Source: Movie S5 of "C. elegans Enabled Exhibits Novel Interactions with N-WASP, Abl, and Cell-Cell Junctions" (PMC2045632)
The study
The authors film the epidermis of living C. elegans embryos and use mutants and RNAi to ask what UNC-34, a regulator of actin filaments, does in migrating epidermal cells and at cell-cell junctions. Much of the work concerns ventral enclosure, the stage when sheets of epidermal cells from the two sides of the embryo move over the ventral surface toward the midline. Two anterior pairs of cells are called leading cells; the more posterior ones are called pocket cells.

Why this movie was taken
To follow the protein in a living wild-type embryo. Full-length UNC-34 carries GFP at its C terminus and is expressed from the HMR-1A promoter, active in all major epithelia and some neurons. The only signal, shown in greyscale, is UNC-34::GFP. Single panel, ventral view, anterior to the left. Each frame is a projection from a spinning-disc confocal 4D recording; frames are 20 s apart. No clock or scale bar is visible in the frames supplied.

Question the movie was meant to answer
Where is UNC-34::GFP found in epidermal cells during ventral enclosure, and does its distribution change over time?

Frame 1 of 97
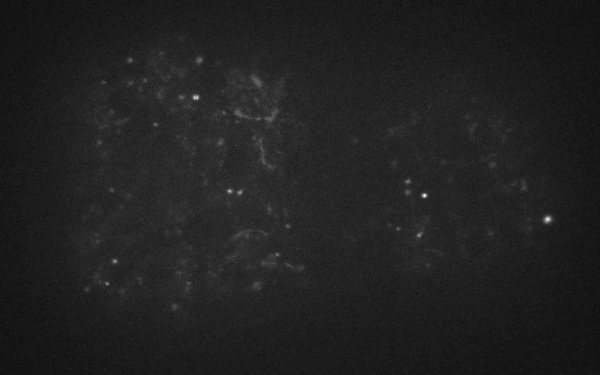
The embryo's epidermis is about to seal its belly. Epidermal cells born dorsally and laterally spread as a sheet, held together by cadherin-catenin junctions, over a ventral substrate of neuroblasts. From other work, the two anterior pairs of leading cells extend actin-rich protrusions, meet their contralateral partners at the midline and form new junctions; the pocket cells behind them then close the remaining opening. UNC-34, like other Ena/VASP proteins, binds near growing actin barbed ends and favours filament elongation, so it could act at the migrating edge, at junctions, or at both in turn. The GFP fusion reports where the protein concentrates, not how active it is.

At this point the ventral surface appears still open. UNC-34::GFP is faint and only weakly enriched along a few thin arcs on the two sides of the anterior half. Two of them bow toward each other across the midline, as expected for free edges of opposing leading cells, though without a membrane marker that identity is probable rather than certain. A short line nearer the midline could be a protrusion or a cell contact. No continuous junctional network is visible yet. Scattered bright puncta may be protein clusters, vesicles or autofluorescent granules, so I would not read them as adhesion sites.

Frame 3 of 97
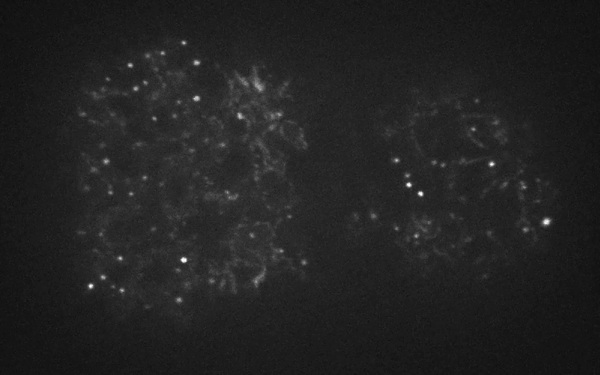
The epidermal cells flanking the gap are probably remodelling their actin-rich edges within tens of seconds, with UNC-34 redistributing as they do so. Over these 40 s, the continuous UNC-34::GFP arc on one side breaks into short segments and patches, while a ragged, branching network appears beside it and short finger-like streaks sharpen farther laterally. On the opposite side, the faint arc shifts slightly toward the midline and becomes part of a rounded outline, as an advancing cell margin would. Such turnover suits protrusive edges better than mature junctions, but two intervals cannot establish sustained migration.

UNC-34::GFP also begins to trace curved cell outlines in the posterior half, and puncta become visible across the embryo, several times as many as 40 s before. A rise this fast and widespread more likely reflects a change in the depth captured than new protein synthesis, so I would not read it as recruitment to junctions, and some of the new anterior detail may have come into view the same way. No closed midline seam is evident.

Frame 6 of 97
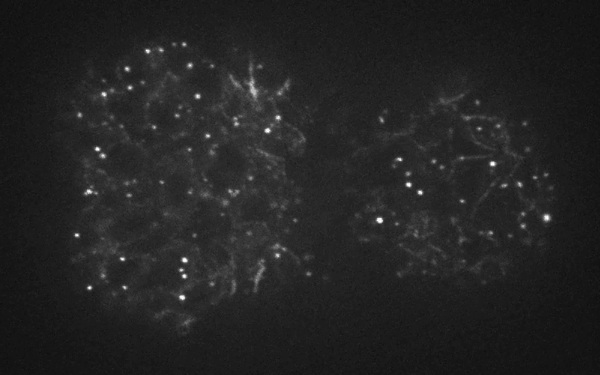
UNC-34 is resolving into two patterns: persistent streaks in the anterior epidermis and linear, junction-like lines toward the tail. The anterior streaks sit in clusters on both sides of the midline at about the same body level. They sharpen into separate spikes over 60 s, so they may be actin bundles in the leading cells, with UNC-34 along them or at their ends. Both clusters also creep toward the midline, narrowing the space between them by only a few percent, while tissue farther forward and back stays put. That would suit an early convergence, but streaks that are lengthening into view could mimic it. One cluster fans away from the midline, so without a membrane marker I cannot call these protrusions reaching across it. The ragged network beside that cluster thins, and the rounded outline opposite fades.

In the posterior half, a transverse line and an oblique one grow clearer and meet at a corner, as borders shared by three cells would. Because that half gains contrast generally, a change in captured depth may contribute alongside any recruitment to junctions. The gap remains wide open.

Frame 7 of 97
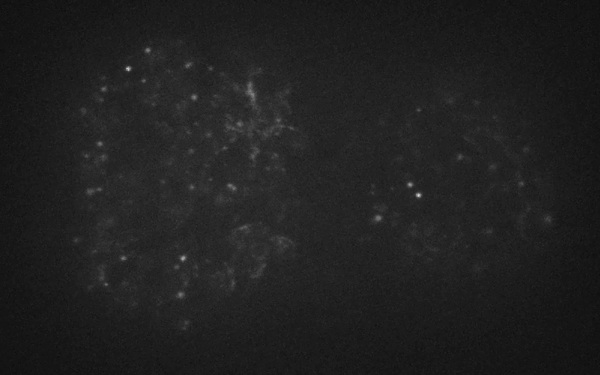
The epidermis has probably not reorganised in these 20 s; the captured depth has most likely changed. Puncta all over the embryo dim or vanish together with the posterior junction-like lines, which is far too broad for UNC-34 to have left junctions or been degraded.

What survives is informative about the probable leading cells. On one side, a ragged, branching network lies medial to the strongest streak, which persists in shortened form. On the other, a curved outline with short irregular segments reappears medial to its weakened streak. Both facing structures stand out while the rest dims, so UNC-34 is probably present along branched, actin-rich margins facing the gap. A plane nearer the ventral surface would favour such margins, because they lie over the belly while the streaks run up the flanks.

The network and rounded outline resemble those seen earlier, so they are more likely margins brought back into view than newly extended protrusions. Their weakening at frame 6 was probably partly a depth effect too. The two sides remain well apart, with no visible midline contact.

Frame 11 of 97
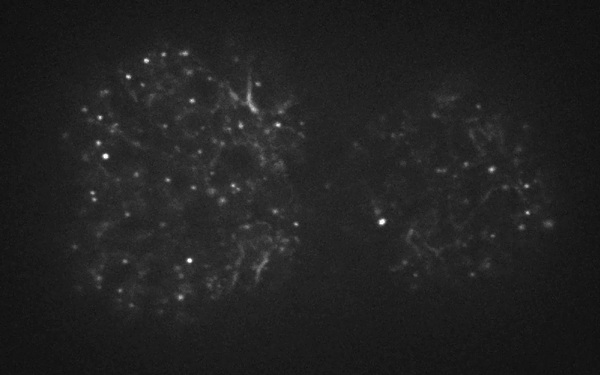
The probable leading cells keep UNC-34 on a few lateral streaks while its pattern medial to them is rebuilt within tens of seconds, and the streaks on both sides now move toward the midline. On one side, the strongest streak persists for 80 s, lengthening and sharpening as a second, slanted streak appears beside it. That persistence suggests a stable actin bundle, or perhaps a border between neighbouring leading cells, since it runs roughly perpendicular to the midline. This cluster and its opposite number step inward, narrowing the space between them by roughly 5 to 10%, while tissue farther forward and back barely shifts. Opposed movement of this kind fits early convergence, although streaks coming into view could exaggerate it.

Medially, the compact branching network spreads and loosens, and by the end faint segments partly ring a dim rounded area closer to the midline. This could be a broad protrusion advancing, but the ring is clear only at the last time point and could instead outline an underlying cell.

Opposite, the curved outline advances little while the streaks beside it sharpen, and no midline seam is visible. Posterior junction-like lines return together with brighter puncta, which supports a depth effect on their earlier fading rather than loss and re-recruitment of UNC-34.

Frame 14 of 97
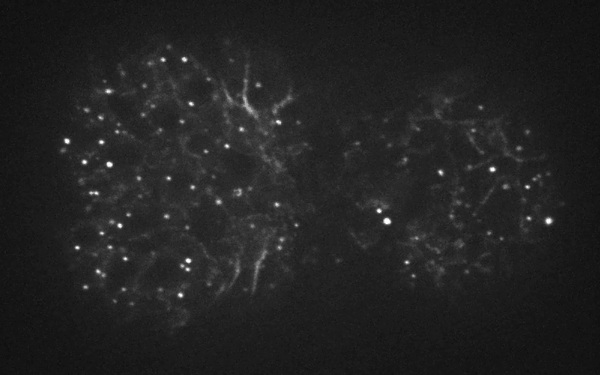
The probable leading cells keep UNC-34 along long-lived streaks while the finer network medial to them stays changeable. On both sides of the midline the streaks become longer and more continuous over 60 s, mainly by becoming visible farther laterally, away from the gap. On one side a third, branched streak sharpens just posterior to the first two; opposite, two run nearly parallel. This arrangement fits borders between neighbouring leading cells at least as well as protrusive actin bundles.

Medially, one cell's fibrous network now trails posteriorly beside the dim rounded area, but the ring around that area has broken up, which weakens my suggestion of a broad advancing protrusion. Opposite, the curved outline moves toward the midline and the streaks behind it follow by a smaller step, as a margin advancing ahead of its cell would; three intervals are too few to call it sustained.

In the posterior epidermis, UNC-34 traces a more connected set of lines on one side, probably cell borders. Because puncta sharpen too, depth probably contributes to these gains. No midline contact is visible.

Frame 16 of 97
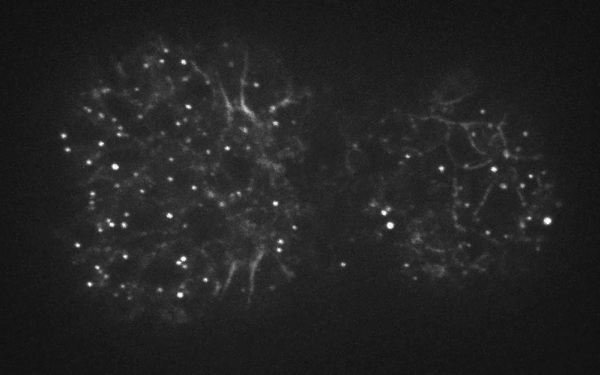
UNC-34 is becoming more clearly resolved along the probable cell borders of the posterior epidermis. Over 40 s, a broken set of lines on one side sharpens into a connected network of curved segments meeting at corners, as borders between closely packed cells would. Most of these lines gain contrast, though one weakens. UNC-34 may be concentrating at junctions, but the brightest puncta nearby are at the display limit and cannot show whether everything is brightening, and dimmer puncta become more numerous over the same time. A change in captured depth, or a flattening or tilting of the sheet, therefore remains at least as likely as recruitment.

The probable leading cells hold their long streaks nearly in place on both sides, and a short extra streak becomes visible posterior to the pair on one side. This stability still fits shared borders or stable actin bundles. Near the anterior midline, a tiny ring of puncta opens into a loose, beaded arc beside the dim rounded area. It could mark a changing protrusive margin or an early contact, but regrouping vesicles would look similar. No continuous midline seam is visible.

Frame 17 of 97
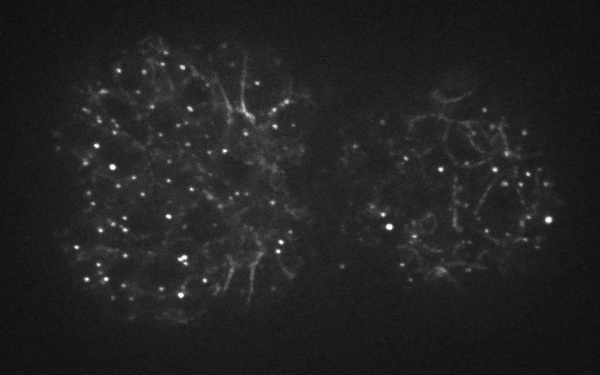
The probable leading cells on one side appear to be building or exposing a finer edge medial to their stable streaks. Within 20 s, the medial ends of the paired streaks fork and run into a faint, looped UNC-34 outline on the gap side. That layout would fit borders between neighbouring cells meeting a protrusive free margin, though one interval does not show advance. Opposite, the streaks hold still while the signal medial to them stays diffuse and ragged. The beaded arc near the midline reduces to a short oblique segment and separate puncta, which weakens my suggestion of an early contact.

In the posterior epidermis, the probable cell borders keep their layout: the long beaded line and the curved borders beside it stay in place. A rounded outline on one side and an arc closing a larger one become a little more complete, and short lines on the opposite side become clearer, so UNC-34 is filling in or coming into view along existing borders rather than the cells rearranging. The ventral gap shows no continuous seam.

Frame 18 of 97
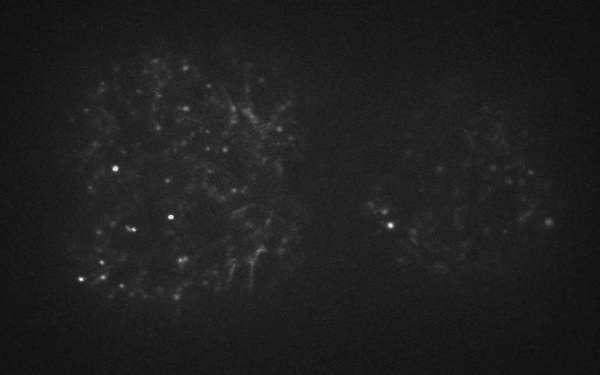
The epidermis probably has not reorganised in these 20 s; the captured depth has most likely changed. Most puncta dim or vanish together with the posterior cell outlines, far too broadly for UNC-34 to have left its sites or been degraded. How much of the posterior network is visible thus depends strongly on depth, and its gains and losses say little about recruitment to junctions.

What survives is still informative. In the probable leading cells on both sides, the streaks fade and shorten at their lateral ends, while their thicker, forked medial ends hold position. On a curved embryo, this would fit sampling closer to the ventral surface, with the medial ends lying more ventrally than the rest. Nearer the midline, a faint broken arc and a short oblique streak now stand out; both had dim precursors, so they are probably existing margins or protrusions rather than new growth. Neither joins the two sides, and no seam is visible.

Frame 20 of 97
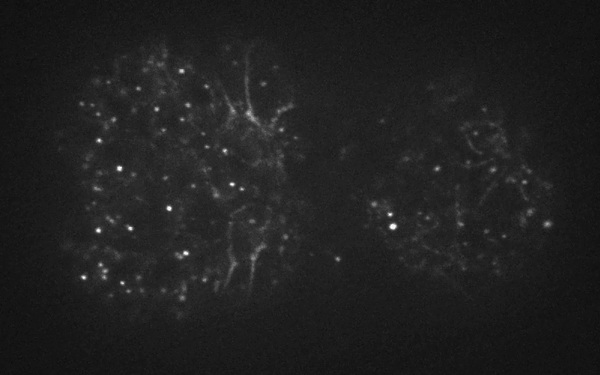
The probable leading cells still have the same framework, and UNC-34 now outlines part of one cell more completely. On one side, one of the paired streaks continues toward the gap as a thin line that meets the short oblique streak, while a fainter, broken line runs medially from the other. Together they nearly enclose a narrow area, as two lateral borders and a medial margin would. This favours shared borders over isolated actin bundles, and makes the oblique streak more likely an edge of that cell than a separate protrusion. The oblique streak was already there and barely moves, so the connecting line need not be new growth.

Opposite, the streaks regain their lateral lengths, and their splayed medial ends stay in place. Puncta and rounded posterior outlines return within 40 s, supporting a depth change, not UNC-34 loss, at frame 18. The faint arc near the midline shrinks to a short segment, and no seam is visible.

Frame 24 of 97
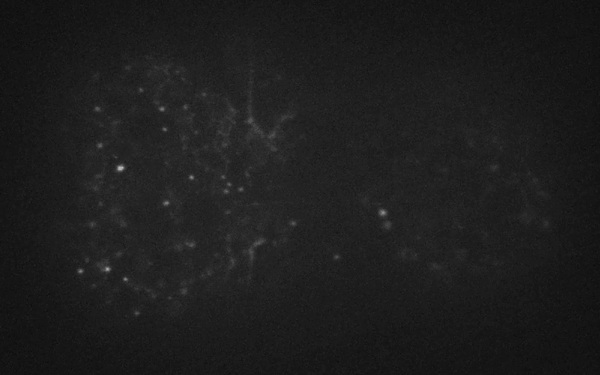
The probable leading cells keep their lateral UNC-34 streaks while the signal medial to them reorganises. On one side, the thin line and oblique streak that nearly enclosed a cell at frame 20 blur into a fine mesh within 20 to 40 s, while the paired streaks persist. This corrects my earlier reading: those medial lines were probably transient protrusive structures, or edges only briefly in view, rather than stable cell borders.

Opposite, the main streak runs into a persistent V pointing at the gap, as borders converging on a cell's free tip might. The V's streak and the bent streak facing it both step toward the midline by similar amounts, narrowing the space between them by roughly a tenth in 80 s. Opposed movement argues against whole-embryo drift and fits the inward steps seen earlier, so the two sides are probably converging, although part of the change coincides with the final dimming.

That dimming comes in one 20 s step and takes puncta and posterior outlines together, so it probably reflects a focus or depth change rather than UNC-34 loss. No midline seam is visible.

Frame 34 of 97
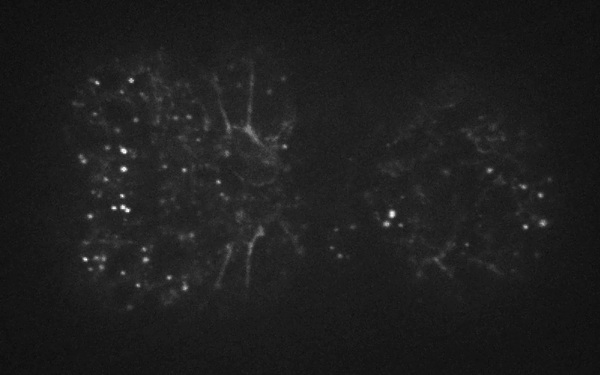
The probable leading cells are converging. On both sides, the medial ends of the main UNC-34 streaks step toward the midline by similar amounts, mostly in the first 100 s, and hold from about 160 s, narrowing the distance between them by roughly an eighth. The movements oppose each other and persist after the dimming lifts, so this looks like real convergence.

The streaks have sharpened into two nearly matched pairs, facing each other at the same body levels. This symmetry favours lateral borders between contralateral leading and neighbouring cells, with UNC-34 thickest where those borders reach the medial side.

Both sides also reach beyond these ends with broad, thin margins. Early in the interval one side shows a rounded mesh with a curved rim close to the midline, which disperses within about 100 s. Then the opposite mesh opens into a fan of curved fibres whose rim persists for at least the last 60 s and moves medially until it lies almost at the midline. This fits broad actin-rich protrusions, with UNC-34 along their rims, extending well ahead of the cell borders. No seam joins the two sides.

Puncta and posterior outlines brighten gradually together, including a branched line resembling a cell corner, so depth or focus probably contributes there.

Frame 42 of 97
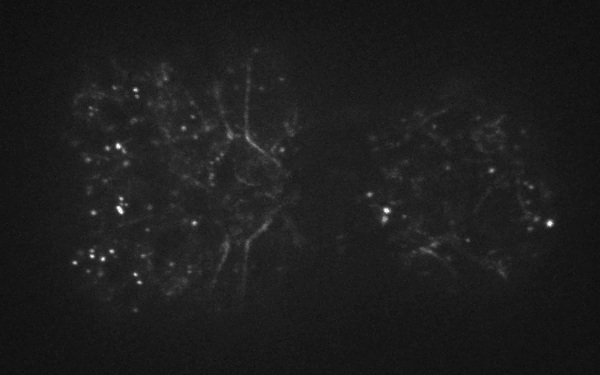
The probable leading cells keep converging, and UNC-34 now marks long, smooth margins angled toward the midline. On each side, the posterior streak of the pair bends at its medial end and continues posteriorly and medially. These oblique segments were short or blurred before; they lengthen and sharpen from about 60 s onward, mirroring each other so that their tips lie much closer together than the bends. The bends themselves approach by less than a tenth, almost entirely from one side. This symmetry suggests opposing free edges drawing toward contact, although they could be borders coming into the captured depth.

The protrusive rims are ahead of these borders. Partway through, the rim of the fan lies at the midline and a fainter curved rim from the opposite cell faces it across a narrow space. By the end the fan has thinned to a few curved strands lying in that space, so the two thin margins may already be touching or overlapping there, which a projection cannot prove. UNC-34 may be consolidating from protrusions into the oblique margins, but nothing here shows whether the same molecules moved. The tips of the oblique segments remain separate, without a seam. Posterior lines and puncta change without a clear trend.

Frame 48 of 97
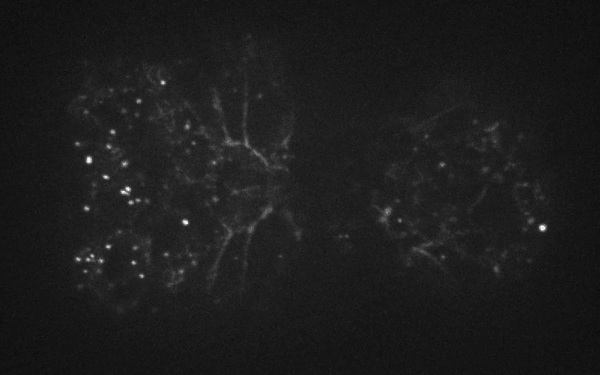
The probable leading cells keep closing on the midline, and UNC-34 now follows a more continuous medial edge on each side. Over 120 s the bends move inward from both sides, narrowing the distance between them by roughly a fifth, with the pace picking up after the first 40 s. A short line bridging each pair of streaks, faint and broken before, becomes nearly continuous in the last 40 s. Streak, bridge, streak and oblique segment thus form one mirrored contour, as lateral borders joined by the free margins of adjacent cells would. This strengthens the border reading over isolated actin bundles.

The oblique segments shorten and their tips do not approach, so I overstated them as edges nearing contact. A faint line may link the tips across the midline at the end, and fine transverse fibres lie in the narrowing space. These could be the thin protrusions seen ahead of the borders, now overlapping, or an early contact, but there is no convincing seam. Posterior outlines show no clear reorganisation.

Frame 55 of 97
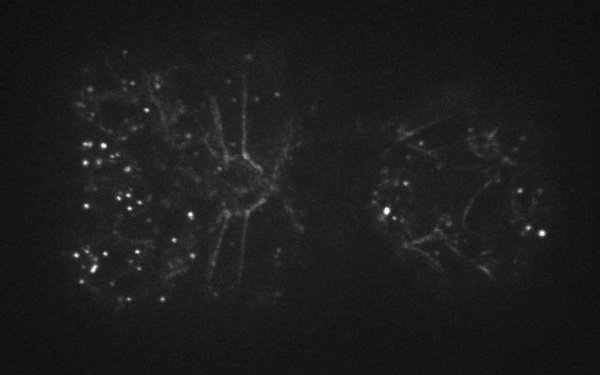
The probable leading cells keep converging at the pace they had reached, and the opposing sheets may be making their first contact. Over 140 s the facing bends move inward from both sides and close roughly a third of the distance between them, fairly evenly over time. The bridges keep their shape as they travel, which fits whole cell margins moving rather than streaks changing independently.

The oblique segments now run toward a common vertex at the midline. Fainter UNC-34 lines diverge posteriorly from it, perhaps marking margins of the next cells back. So my frame 48 doubt about these segments as edges nearing contact was too strong, although adjoining signal in a projection cannot prove a junction.

Anterior to the vertex, a fine mesh occupies the remaining space where transverse fibres lay, probably overlapping protrusions. There is no linear seam yet. Farther back, UNC-34 begins to gather at a tip on each side of the gap where posterior borders meet, probably the edges of pocket cells. Posterior borders, including a curved line, sharpen while some puncta brighten, so depth may contribute there.

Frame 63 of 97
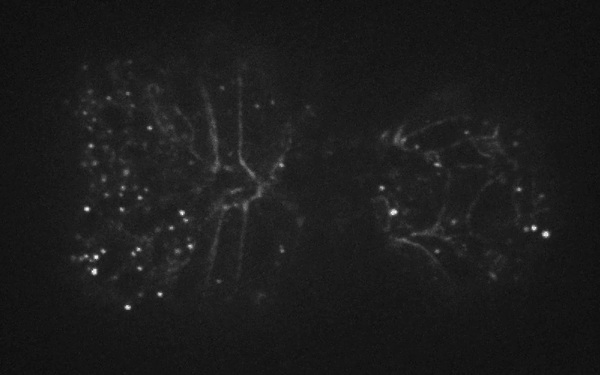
The probable leading cells keep converging and may be starting to zip together at the midline. Over 160 s the facing bends close by roughly a quarter, at about half their earlier speed, while the vertex shifts anteriorly and the oblique segments running to it shorten. UNC-34 is strong and continuous through the vertex. The slowing, with contact growing at the vertex, fits opposing margins sealing progressively from a first contact, although the sheet could also be pulling the vertex forward.

Just anterior to it, patches in the narrowing space resolve over the last 80 s into a short streak near the midline. Meanwhile the bridge on one side breaks up and the other becomes thicker and more uneven. UNC-34 may be leaving free margins for overlapping protrusions or a nascent contact, but no complete seam is visible.

The posterior sheet is closing too. The probable pocket-cell tips approach from both sides, narrowing their gap by roughly an eighth, and short UNC-34 spikes sharpen at one of them, facing the gap. Behind them, UNC-34 traces longer, curved borders around rounded cells; puncta there brighten little, so local remodelling is plausible, though a tilt of the sheet could contribute.

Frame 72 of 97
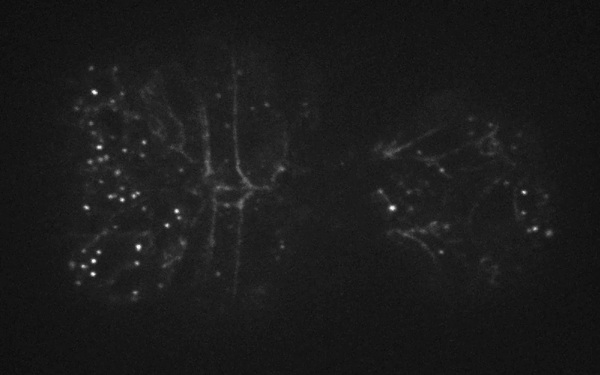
The opposing leading cells are probably converting their first contact into a short midline junction. Over 180 s the facing bends close by about another fifth. The vertex, where UNC-34 lines diverged directly at frame 63, acquires a short line running posteriorly along the midline before it meets a lateral branch. A contact zipping shut behind the leading cells would produce this, and it is the best candidate yet for a seam.

Anterior to the vertex, the short midline streak lengthens and straightens until it almost reaches the vertex and meets a lateral border, and its UNC-34 signal more than doubles. The bridge on one side fades over the same time while the opposite bridge persists, weaker. That cell's margin may have reached the midline, or UNC-34 may have left it for the new contact, but the streak and persistent bridge still enclose a narrow space, so sealing looks incomplete.

In the posterior epidermis, both probable pocket-cell tips keep advancing, narrowing their gap by about a fifth. On one side the spiky UNC-34 cluster becomes continuous with a sharper oblique line as it moves. The curved borders behind it weaken, possibly through depth.

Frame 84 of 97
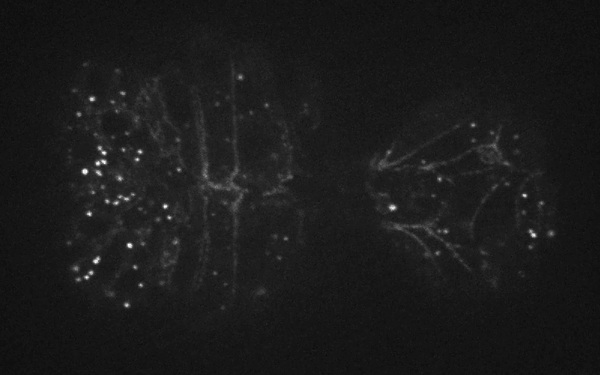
The first pair of opposing leading cells has probably sealed. The narrow space between them collapses over 240 s: the remaining bridge breaks up by about 80 s and then fades, while the midline streak persists and thickens. By the end, UNC-34 forms one short line at the midline that joins lateral borders from both sides, as a new contralateral junction would. The bridge fades more than it travels, so UNC-34 may be leaving a free margin once contact forms, although overlapping edges could look similar. A small triangle at the posterior vertex suggests incomplete closure there.

The line running posteriorly from that vertex breaks from about 120 s and leaves a detached forked segment, so I was too confident at frame 72 that it was a seam; it may have been a changing margin.

Farther back, the probable pocket-cell edges continue to approach from both sides, narrowing their gap by about another fifth. UNC-34 marks their converging tips and sharpening branched borders, but these edges remain apart.

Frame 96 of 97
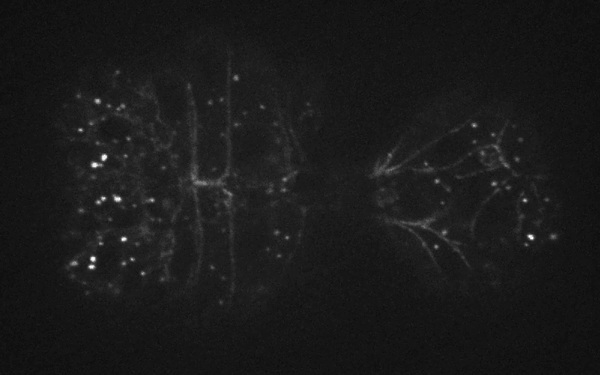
The newly joined leading cells are probably maturing their contact into a stable junction. Over 240 s the sagging, ragged midline segment straightens into a short, sharp line, mostly in the first 120 s, without lengthening appreciably. The anterior lateral borders of opposite sides narrow from fuzzy bands and line up across it, as tension along joined junctions would do. UNC-34 stays concentrated on this line, which suggests the protein remains at the contact after protrusion has ended. The posterior triangle thins late to a small kink where the opposing borders are offset, so it may have been a junction still resolving, and closure there looks nearly complete.

Behind it, the detached forked segment breaks into spots while a faint line along the midline begins to bridge toward it, perhaps an incipient seam.

The probable pocket-cell tips, still marked by UNC-34, close by about another fifth but remain apart, so enclosure is unfinished. Anterior mesh and puncta thin together, probably through depth.

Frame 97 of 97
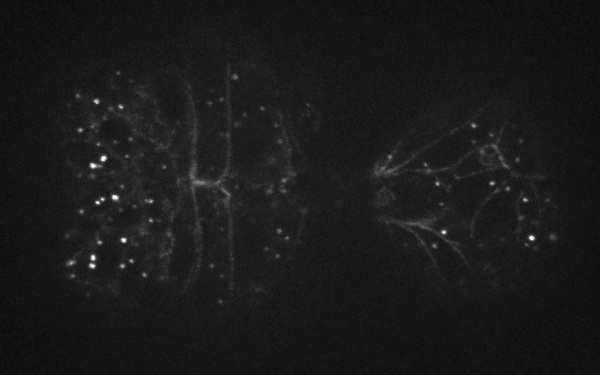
The leading-cell contact holds, and its last irregular corner is probably settling into continuous junction. UNC-34 stays on the short midline line, which neither lengthens nor fades. At its posterior end, the oblique segment that was separated from it by a small break now runs into it as a thin, continuous line linking the offset lateral borders. This fits a short junction between imperfectly aligned cells better than a remaining hole, though one 20 s interval cannot exclude a focus change.

Behind it, the faint midline line is no clearer, so my suggestion of an incipient seam remains weak. The probable pocket-cell tips keep their UNC-34 and their separation, leaving enclosure unfinished.

Across the movie, UNC-34 appears at probable free margins and lateral borders, then at the new midline contact. That suggests roles in both migration and junctions, but localization alone cannot show what it does there.

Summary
Ventral enclosure draws epidermal sheets from both sides over the belly, where opposing cells meet and form junctions. At 0 min (frame 1), UNC-34::GFP showed only faint arcs and mesh beside an open gap. By about 4 min (frame 14), it marked long streaks in the probable leading cells, with changeable networks medially. Broad dimming in single steps, at about 2, 6 and 8 min (frames 7, 18, 24), was probably a depth effect. The streaks on the two sides already moved toward each other in these first minutes, by roughly a quarter of their separation by frame 20, while tissue elsewhere barely shifted. Thin curved rims reached ahead of them, almost to the midline by about 11 min (frame 34). The streaks then resolved into mirrored lateral borders joined to medial margins. By 18 min (frame 55), the opposing margins had converged and their oblique segments met at a midline vertex; convergence then slowed to about half its speed. Between about 21 and 28 min (frames 63–84), the remaining space collapsed and a short midline contact formed; by 32 min (frame 97), it was sharp and linked the lateral borders. The probable pocket-cell tips approached from about 18 min, more than halving their gap, but remained apart, so enclosure was unfinished. Convergence and the new contact are visible; the forces and UNC-34's contribution are not.

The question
The movie answers partly, and more clearly late than early. UNC-34::GFP lies along probable cell borders, at probable free margins with nearby mesh or fibres, and in bright puncta of unknown identity. Its distribution changes: signal along the leading margins (frames 48–63) gives way to a short midline contact as those margins meet (frames 63–84). The contact's signal rises two- to threefold, then holds (frames 84–97). Lateral borders keep signal throughout convergence, and the converging pocket-cell tips are also marked (frames 55–97). This pattern fits other work in which an Ena/VASP-dependent actin network helps consolidate midline junctions [PMC13072950]. Early recruitment is uncertain because depth varies. Without a membrane or junction marker, cell identities and exact junctional localization remain inferred, and localization does not show function.

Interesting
1. As the leading cells meet, UNC-34 fades first from one free margin and then from the other while the midline streak strengthens (frames 63–84). The protein might pass from protrusion to junction. Confidence is moderate for the pattern, low for transfer. Photoconverting UNC-34 at the margin, alongside a junction marker, would distinguish movement from fresh recruitment.

2. Several posterior borders converge on two UNC-34-rich tips facing the gap (frame 97). In other work, non-muscle myosin forms puncta at the front of pocket cells, which close by a purse-string-like process [PMC7710025, PMC13072950], so actin or tension may concentrate here; or overlapping borders may simply add brightness. Confidence is high for the convergence, low for its mechanics. Imaging actin, myosin and a membrane marker, then laser-cutting a tip and measuring recoil, would test this.

3. The opposing posterior lateral borders meet with an offset, joined by a short oblique segment (frames 96–97). Contralateral partners may seal before aligning fully, leaving a junction to be remodelled, or the offset may be normal and stable. Alignment is known to be regulated, since it needs the anillin ANI-1, perhaps through the underlying neuroblasts [PMC7710025]. Confidence is moderate. Longer recordings with a junction marker in several wild-type and *unc-34* mutant embryos would show whether it resolves and whether UNC-34 matters.

